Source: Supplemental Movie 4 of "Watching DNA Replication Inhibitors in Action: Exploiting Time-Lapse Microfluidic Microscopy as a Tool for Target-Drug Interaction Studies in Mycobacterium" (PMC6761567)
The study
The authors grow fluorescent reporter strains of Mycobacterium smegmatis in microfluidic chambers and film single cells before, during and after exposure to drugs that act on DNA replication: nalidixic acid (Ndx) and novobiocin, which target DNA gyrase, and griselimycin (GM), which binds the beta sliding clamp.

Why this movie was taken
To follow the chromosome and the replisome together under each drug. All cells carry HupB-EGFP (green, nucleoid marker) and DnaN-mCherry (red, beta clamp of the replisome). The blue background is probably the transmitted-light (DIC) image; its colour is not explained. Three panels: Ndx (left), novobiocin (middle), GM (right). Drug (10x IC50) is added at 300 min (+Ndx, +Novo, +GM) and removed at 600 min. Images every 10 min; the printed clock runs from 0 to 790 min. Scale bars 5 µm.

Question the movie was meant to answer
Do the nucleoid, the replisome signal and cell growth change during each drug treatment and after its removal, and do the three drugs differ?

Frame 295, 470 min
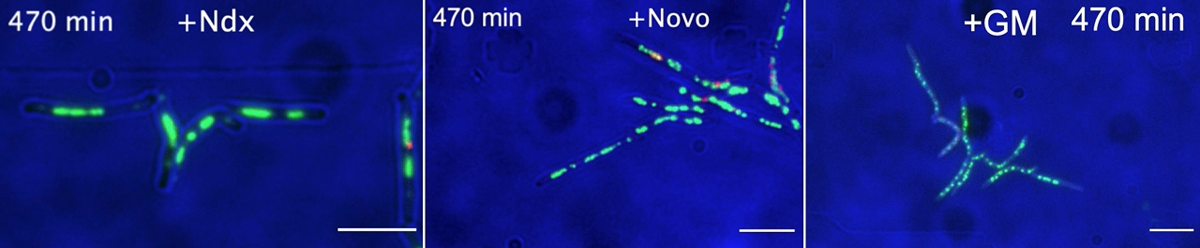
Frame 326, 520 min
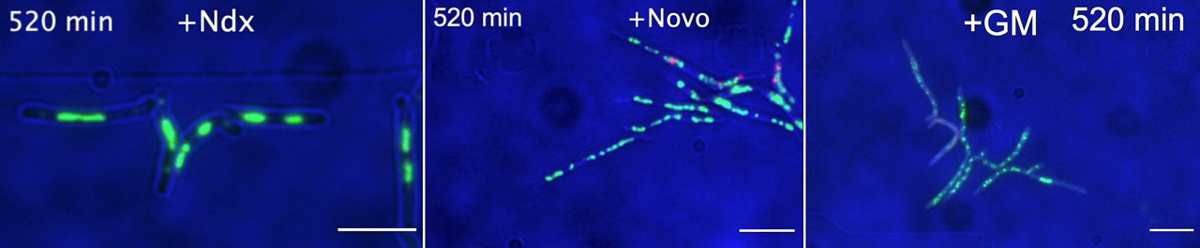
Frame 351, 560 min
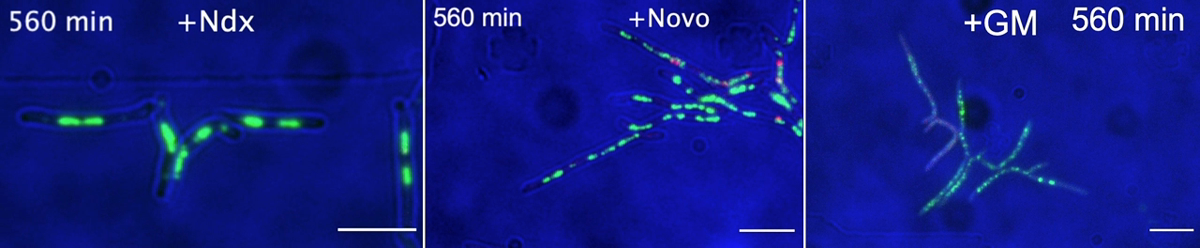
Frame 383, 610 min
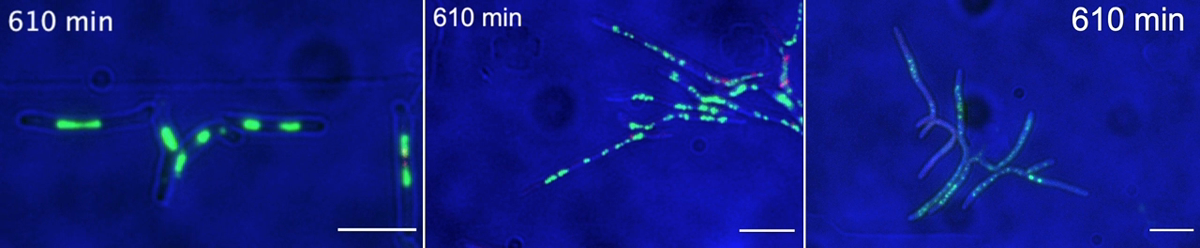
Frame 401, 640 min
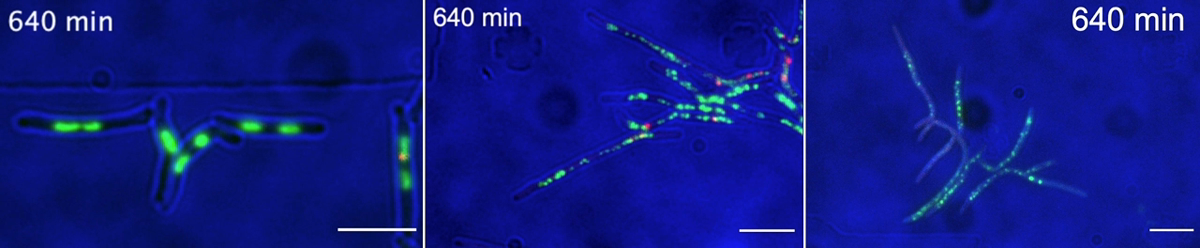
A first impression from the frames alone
A cell almost without organised HupB keeps its outline and lengthens forked arms for hours. Frames: a pale curved segment is present by about 430 min, while its neighbours keep beaded HupB. It stays HupB-poor to 790 min, yet its arms lengthen and a clear forked outline is seen from about 610 min. Because the loss is confined to one sister while division continues, this may be a cell born with little or broken DNA, for example by septum closure over an incompletely copied chromosome, and not a slow drug effect in every cell. If it lacks usable DNA, several hours of polar growth would have to run on inherited protein and stable RNA. The fork may be new poles after a division, which would be more surprising still, but pushing or overlap by neighbours is possible.

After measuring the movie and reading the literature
Growing drug-treated cells dilute their chromosome protein
A bacterium that seems to lose its chromosome label under griselimycin shows about the same total label while it lengthens about fourfold, so the label looks thinned out by growth and not lost, provided the movie's brightness scale is roughly linear.

What cannot be tested comes first: this cell has no DNA stain, origin marker or septum marker, and the movie's brightness scale is unknown. A strongly curved scale would turn the main result, a flat total, into a fall.

The first reader saw a pale curved cell under griselimycin that lengthened for hours with little organised HupB, and suggested a daughter born with little or broken DNA. The pale growing cell is real. The birth story is not supported.

Traced back, the cell is the lower part of a long beaded cell. At 360 min it is nearly as bright per length as its neighbour, and the kink that separates it from its upper sister appears at about 420 min, two hours into the drug. Its mean HupB signal then falls fourfold, but its total does not: 394 at 360 min, 418 at 500, 394 at 600, 422 at 790, while length goes from 3.4 to 15.3 µm. The totals of 3 further units, including the beaded neighbour and the sister, are also roughly flat during two- to threefold lengthening, so 4 of 4. The right-hand unit first rose 31% and the neighbour about 20%, so accumulation slowed before it stopped. Before drug, in the one cell traced, the total doubled as the cell lengthened from 3.6 to 8.8 µm. The simplest reading is dilution of a fixed pool by growth. What sets the curved cell apart is that its beads smooth out while its neighbour keeps them for hours.

The fork has a plain origin. Two new poles grow from the kink, by eye one from each sister, so only one short arm belongs to the curved cell. The cell probably still made protein late: DnaN-mCherry nearly doubled after 690 min.

The source paper already describes the phenotype: dispersed HupB in 17% of 155 griselimycin-treated cells, half of 20 still growing. Fig. 5G shows a look-alike, and Fig. S3C a smooth cell with smooth Hoechst, which argues against empty cells but not against broken DNA. The paper plots falling intensity and offers fragmentation as one meaning; I found no statement on amount. In E. coli with blocked replication, HU relative abundance also decreases as the genome is diluted.

What is left as new is small: in one panel, 4 units, dimming looks like dilution. The mechanism, a HupB pool tied to DNA, is untested. Integrated HupB and Hoechst per cell from raw images, split by growing and arrested cells, would settle it.

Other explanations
1. Born with little or broken DNA (first reader). For: palest cell, near a division. Against: bright and beaded before and at the kink, normal HupB per length. Little HupB at birth about 3%; broken DNA at birth not excluded, about 15%.
2. Fragmentation or degradation during GM (the authors' suggestion for some cells). For: beads are lost here and kept for hours in V. Against: no clear fall in total, no single bright condensed spot, no growth arrest, late rise in red. HupB could outlast damaged DNA; about 20%.
3. Real fall in HupB hidden by display scaling. For: gamma of 1.5 or more would give a 40% or larger fall. Against: background is flat and the pre-drug cell behaves as a linear measure would, though that control keeps mean intensity constant and so does not test gamma. About 20%.
4. Growth on inherited protein only. Against: red nearly doubles after 690 min with green changing little. Late maturation or changed imaging not fully excluded. About 10%.
5. Fork by branching or pushing neighbours. Against: both arms start at the U1/U2 kink. No septum marker. About 7%.
6. Focus artefact. Against: flat background, sharp outline, beaded neighbours in the same frames. About 3%.

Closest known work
Nearest: PMC6761567 (opened; the source): same strain, drug and phenotype, including growth with dispersed HupB. Left as new: amount against concentration.
PMC11666246 (opened, passages only): E. coli with replication blocked keep growing with one nucleoid, converge toward linear growth as the genome is diluted, and relative abundance of HU, H-NS and Dps decreases with genome dilution. Same kind; differs in species, block (CRISPRi of oriC) and method (proteome). Left as new: the mycobacterial, same-cell time course.
Not opened, abstracts only: PMC5676037 and PMC10028186 (HupB organises the mycobacterial nucleoid), PMC7376268 (blocked DNA synthesis in E. coli: filaments, nucleoid dispersion, anucleate cells).

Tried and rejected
Birth without HupB: rejected by tracing back. Single deviant sister: rejected. Saturation, background drift and bleaching as causes: not supported. HupB exclusion from tips as proof of DNA: weak, red is lower there too. Display gamma: could overturn the flat total, cannot be resolved from the file. Matching U2 to Fig. 5G by mirror and rotation: similar shape, identity not proved. ParB-free cells under GM: none clear by eye. Novobiocin panel green also levels off, but cells overlap and leave the field; not used. X: the printed 'G mean' in a check is wrongly scaled and is not used, only its length and total.

